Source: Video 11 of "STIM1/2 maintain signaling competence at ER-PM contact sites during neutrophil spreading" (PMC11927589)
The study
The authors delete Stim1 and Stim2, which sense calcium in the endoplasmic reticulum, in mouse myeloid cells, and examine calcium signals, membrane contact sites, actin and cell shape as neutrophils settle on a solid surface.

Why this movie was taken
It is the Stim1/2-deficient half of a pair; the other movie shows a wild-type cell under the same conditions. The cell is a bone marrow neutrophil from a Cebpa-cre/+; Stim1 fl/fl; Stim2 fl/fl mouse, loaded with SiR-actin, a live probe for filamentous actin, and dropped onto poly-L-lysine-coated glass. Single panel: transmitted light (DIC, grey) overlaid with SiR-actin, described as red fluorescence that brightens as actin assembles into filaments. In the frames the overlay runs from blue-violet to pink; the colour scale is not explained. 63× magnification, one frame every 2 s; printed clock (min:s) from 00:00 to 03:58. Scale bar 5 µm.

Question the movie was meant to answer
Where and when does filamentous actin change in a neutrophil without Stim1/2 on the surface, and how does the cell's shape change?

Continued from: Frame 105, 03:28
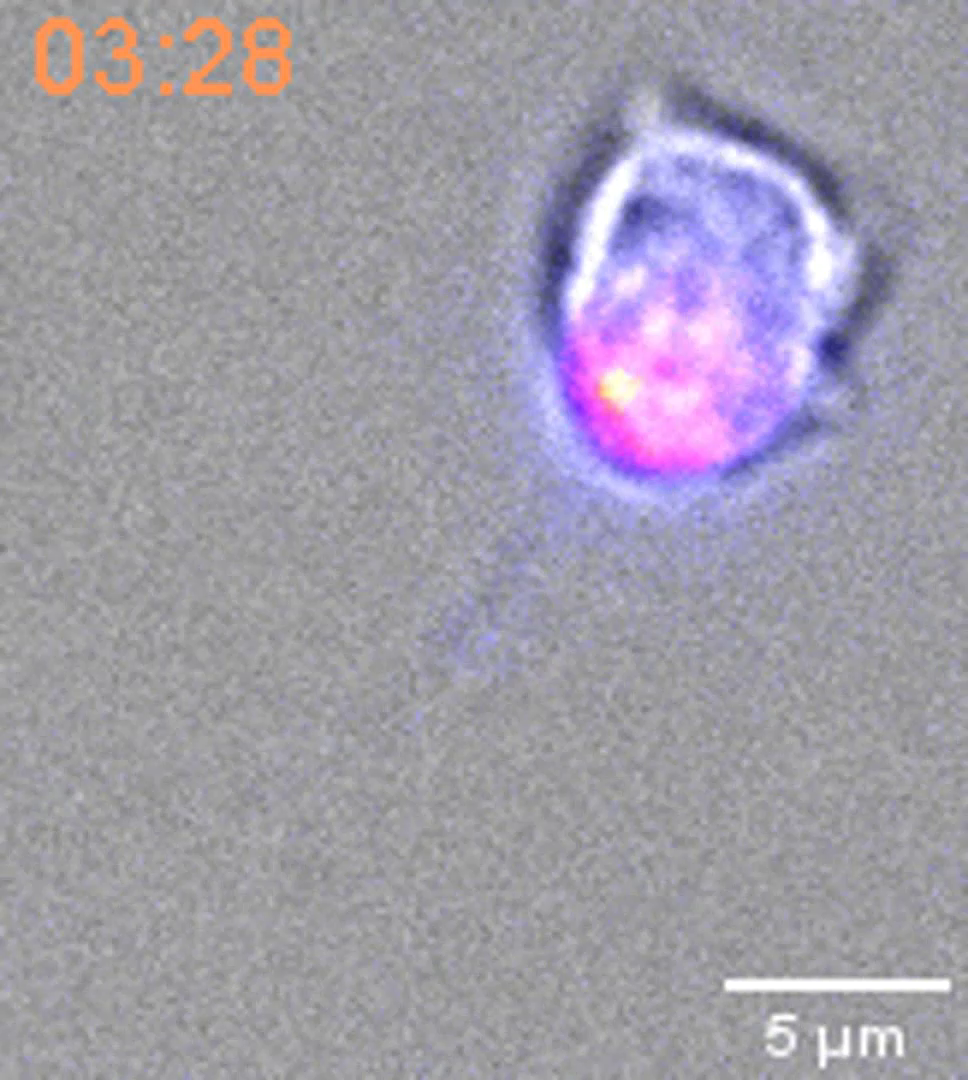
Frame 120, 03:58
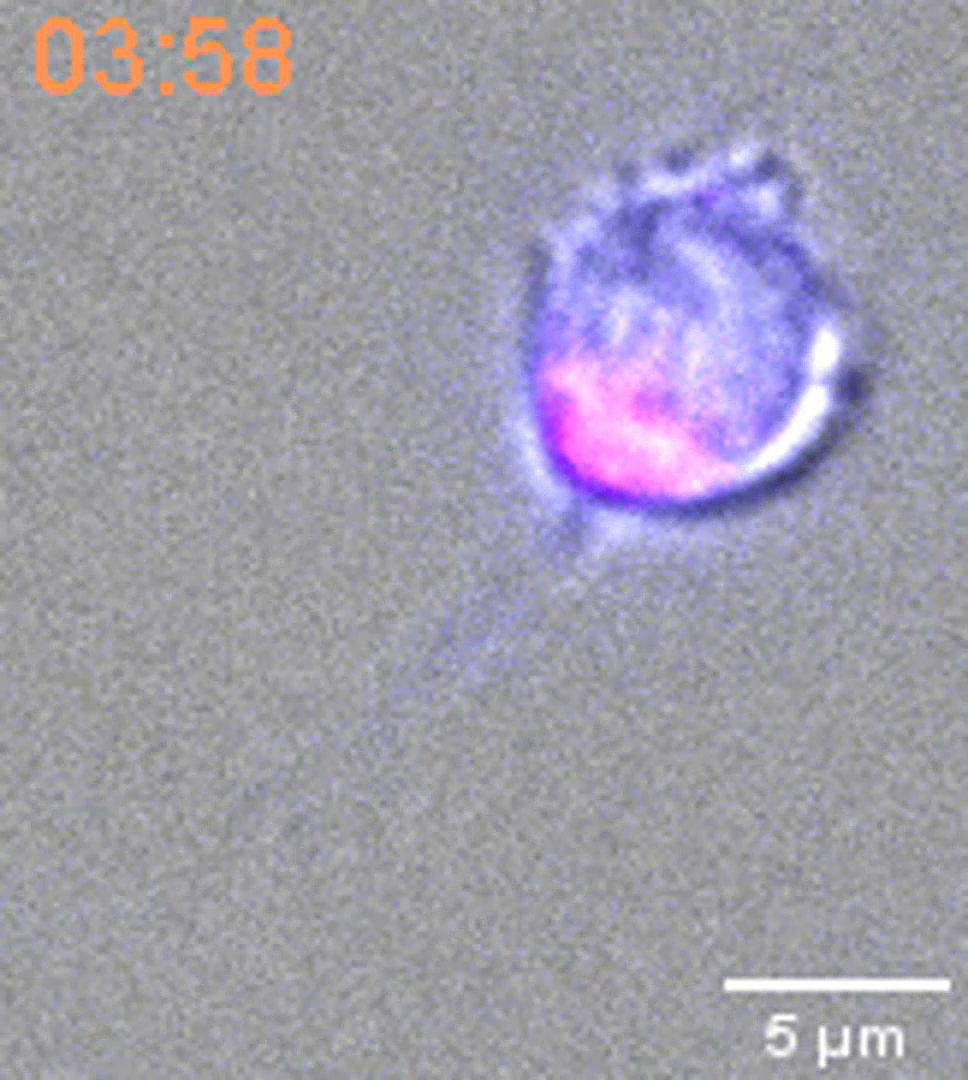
The Stim1/2-deficient neutrophil first stays rounded, then reopens a ruffling front opposite its retained actin-rich rear. The flank projections have largely subsided by 03:52. The smooth, refractile front then gives way locally, and by 03:58 a knobbly crown spans much of it, so the collapse was a pause. Local Rac–Arp2/3 activity has probably recovered.

SiR-actin withdraws from mid-body before this, its domain shrinking from about 15 to 12 µm² and gathering by 03:44 into a sharply bounded rear cap as the dense spot disperses. Such a cap may preserve the cell's axis by keeping RhoA–myosin activity at the rear. A faint front focus returns around 03:48, just before the ruffles spread, again supporting a link to ruffling.

The whole cell, not just its rear edge, slips back about 1.3 µm toward the strand, which stays fixed on the glass. From about 03:46 a small point of the rear edge draws out toward the strand. Tension in the tether could reel back a cell whose front has lost its grip, though respreading or a loosened hold on the glass could also shift it. This cell can polarise, crawl, round up and ruffle again without STIM, but one cell cannot show how efficiently.

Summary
A neutrophil crawls by dividing labour: actin assembly, driven in other neutrophils by Rac and Cdc42, pushes the front, while RhoA controls myosin contraction at the rear (PMC8595366). This Stim1/2-deficient cell builds such an axis. Nearly round with one protrusion at 00:00, it has a ruffling front and SiR-actin-rich rear by 00:30. It stretches to about 19 µm by 01:28 because its tail lags, probably held by poly-L-lysine. The front re-steers as lobes compete (01:04–01:28 and 02:08–02:28). Tail retraction then overtakes front advance, rear filaments gather into a dense mass by 02:08, and from about 02:34 a thin, apparently anchored strand trails behind. The front then collapses and the cell rounds to about 9 µm by 03:28 and slides back about 1.3 µm toward the strand, before ruffles reopen at 03:52–03:58. The body ends about 12 µm from its start, yet about as compact as it began, so it crawled without lasting spreading. Contraction, GTPase activity and adhesion are inferred; only filament distribution and shape are visible.

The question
The movie answers this clearly for one cell, but only partly for STIM-deficient neutrophils in general. Filamentous actin is broad at 00:00, concentrates at the rear from about 00:16, and forms a sharply bounded cone by 00:58. The cone keeps its area, about 23 µm², until 01:58 while an actin-poor front grows ahead of it. It then compacts around a dense mass at 02:08–02:44 and survives rounding as a rear cap at 03:58. The front stays dim apart from an intermittent small focus. Shape goes from round to elongated, then compact and ruffled again. Polarisation, protrusion and rear withdrawal can therefore occur without STIM, provided deletion is complete in this cell. In U2OS cells, by contrast, losing STIM1 reduces ruffling and migration (PMC5428229). The paired wild-type cell follows the same sequence: a tuft, an actin-rich rear, elongation to about 17 µm by 01:36, then tail withdrawal that leaves a faint strand. Its rear gathers a much larger bright mass, up to about 8 µm² against about 2 µm² here by the same measure. Weaker compaction without STIM would explain that, but two cells with possibly different labelling or display scaling cannot establish it; calcium and contact sites are not imaged.

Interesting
1. The rear actin cap outlasts front collapse (02:58–03:58), and new ruffles form opposite it. It may store the polarity axis. The persistence is clear; a memory role is a guess, though in HL60 neutrophil-like cells RhoA–ROCK–myosin II makes the rear resist new fronts (PMC8595366). Inhibiting ROCK or myosin during rounding, while imaging a RhoA sensor, would test whether the axis is lost.

2. A small front actin focus travels with the winning lobe and often accompanies ruffling. It fades by about 02:12 while ruffles continue, and another appears about 2 µm aside at 02:42 in a new crown. These could be ruffle bases or actin-coated vesicles. I am moderately sure of the association and unsure of the identity. Confocal stacks with Arp2/3 and endocytic markers, plus Arp2/3 inhibition, could distinguish these.

3. A faint, weakly labelled strand stays fixed from about 02:34, and after the front collapses the whole cell slides about 1.3 µm toward it. It may be a retraction fibre carrying tension, though respreading could explain the slide. My confidence is high that the cell moves back, moderate for the fibre and low for tension. A membrane dye and laser cutting could test for recoil; a less adhesive coating could test dependence on the substrate.

